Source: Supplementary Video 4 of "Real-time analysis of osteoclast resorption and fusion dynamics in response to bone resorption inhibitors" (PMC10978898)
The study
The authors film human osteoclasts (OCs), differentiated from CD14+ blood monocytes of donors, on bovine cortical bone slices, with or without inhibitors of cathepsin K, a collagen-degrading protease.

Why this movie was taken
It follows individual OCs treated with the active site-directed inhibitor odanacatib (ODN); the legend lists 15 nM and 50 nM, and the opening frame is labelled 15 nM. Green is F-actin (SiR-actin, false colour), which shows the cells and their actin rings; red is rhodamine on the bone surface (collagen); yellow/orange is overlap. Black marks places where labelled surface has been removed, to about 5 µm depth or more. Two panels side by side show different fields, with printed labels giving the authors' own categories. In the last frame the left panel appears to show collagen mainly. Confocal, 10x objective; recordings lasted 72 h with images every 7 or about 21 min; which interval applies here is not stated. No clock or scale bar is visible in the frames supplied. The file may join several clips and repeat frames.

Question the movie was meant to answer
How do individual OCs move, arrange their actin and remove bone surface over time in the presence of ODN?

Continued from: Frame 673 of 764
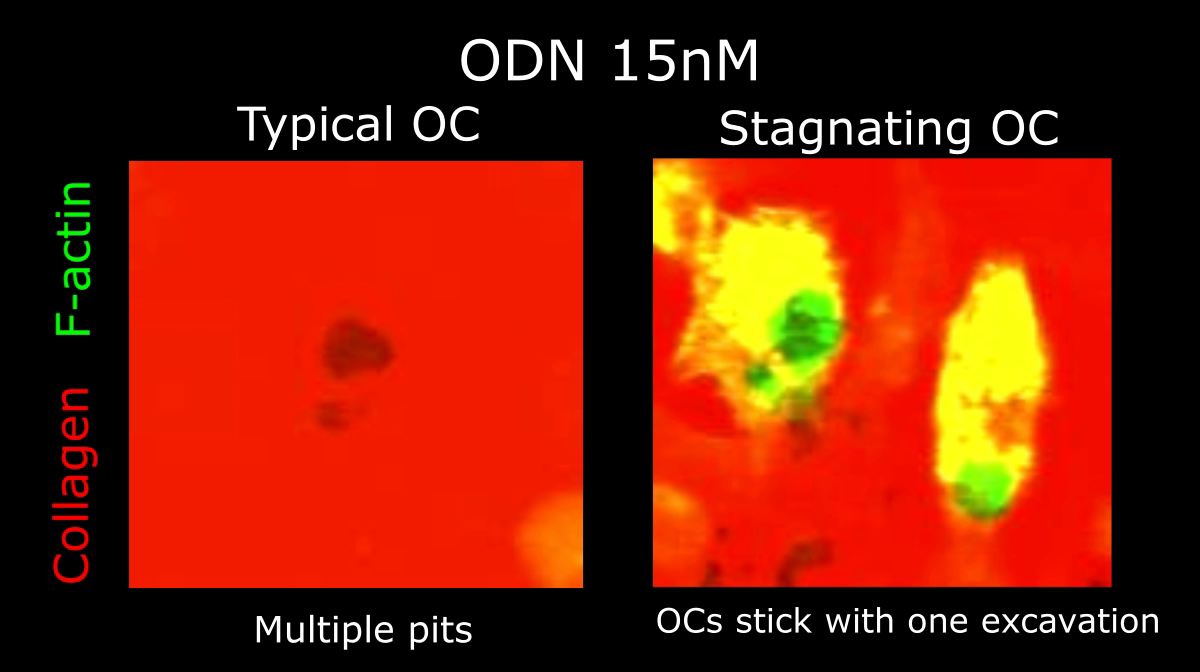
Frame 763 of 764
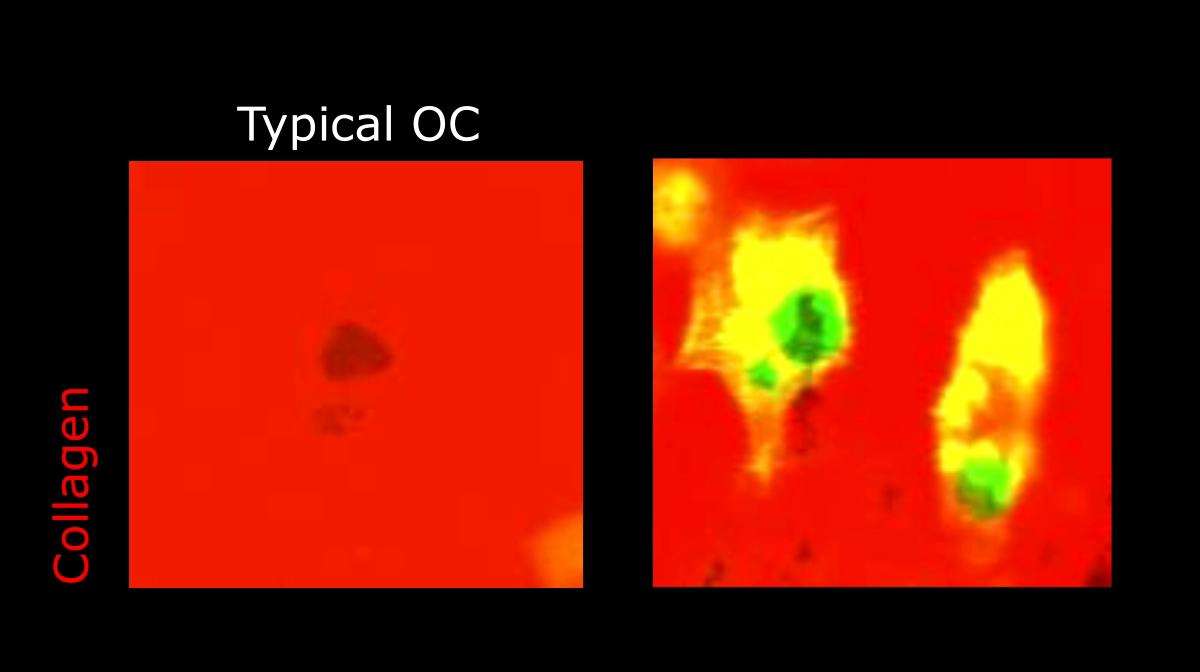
Both stagnating osteoclasts end the record attached to the excavations they started, which supports the printed label. The main cell keeps its actin around a pit that does not clearly widen. Over the floor, F-actin clears from about a quarter of the pit, leaving a dark centre with neither actin nor much collagen, and then partly returns. This is probably the ruffled border withdrawing and reforming, so resorption may have paused, although the cell stays. Meanwhile, its lower margin draws out into a lengthening tail and one flank splits into thin fibres, suggesting peripheral retraction around a fixed adhesion.

The second cell briefly refills its mid-body gap with F-actin, then loses it again, leaving a dense far end and separate actin clusters near its pit. Actin over the pit floor becomes uneven without clear enlargement.

The typical osteoclast's pits stay bare and do not enlarge to the end. This view is still being updated, since the cell at the margin and the pits themselves keep fading, so it does count as evidence that uncovered pits stop growing. The fading, probably of label or focus, limits how small a change could be seen. Without untreated cells here, the movie cannot attribute either behaviour to cathepsin K inhibition.

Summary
Osteoclasts seal themselves to bone with podosomal F-actin, then release acid and cathepsin K beneath the seal. Odanacatib limits the collagen-digesting step. No clock is visible, so times are frame numbers; playback slows after 205, more in the typical panel, so the two panels cannot be compared frame for frame.

The typical osteoclast was spread, with a partial actin band, at frame 33. It rebuilt its ring at alternating ends of the cell by 125 without visible collagen loss, then exposed a dark round pit, a shallower patch and a faint arc as it moved off by 203. It withdrew to the field's edge by 301. The round pit did not grow afterwards, and the fainter marks faded from view.

The stagnating osteoclasts stayed. The main cell assembled dense actin around a collagen-poor centre by 203–205, beside an early dark spot probably dug by the same cell. That excavation widened steadily until about 450, to roughly three times its area at 207, then levelled off. The second cell held a compact actin mass at 205, revealed a small pit by 301 that became clearly broader by 487, and kept it at one end of its body to 763. Both cells reshaped their lobes, margins and mid-body actin extensively without abandoning their pits.

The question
The movie answers this partly. At 15 nM odanacatib, it shows two patterns. One osteoclast cycled its actin, excavated in separate episodes and moved on (33–301). Two others kept actin over one main excavation each while remodelling around it (205, 301, 579, 763), although the main cell also enclosed the early dark spot.

The movie cannot show whether odanacatib causes either pattern, because untreated cells are absent. The companion control clip shows trenches as well as pits, and untreated osteoclasts in other work also make several pits separated by migration (PMC5482982). How common each pattern is cannot be judged here; the legend gives about 75% and 25%. No 50 nM clip appears. Pit depth is not measured. The stagnating panel holds about 200 distinct images, which fits 72 h at about 21 min each. If so, the main excavation widened for about 21 h and the cell then stayed about another 25 h. Pits in untreated cultures took 2–32 h in one experiment (PMC5482982).

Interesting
First, the main excavation stops widening after about 450, yet actin persists to 763. Attachment may outlast lateral erosion, perhaps because undigested collagen limits progress, or erosion may continue downward. I am confident of the levelling off, not the cause; dense actin can mask a pit, so part of the earlier widening may be exposure. Depth-resolved imaging with a pH reporter, plus inhibitor washout, would separate these.

Second, F-actin over the main pit's floor turns from even to patchy, clears from about a quarter of it around 700–720, and partly returns by 763. Central actin marks the ruffled border in related cultures, so resorption may pause and restart under a cell that never leaves; a floor sinking below focus could look similar. Confidence in the change is good and in its meaning low. Confocal stacks with membrane and vinculin labels would help.

Third, the second osteoclast elongates and opens mid-body actin gaps while its pit stays at one end. Part of the cell may remain anchored while the rest attempts migration. The geometry is clear, but the anchoring is a guess. Traction imaging, or local laser disruption of pit actin, could test whether it releases the cell.

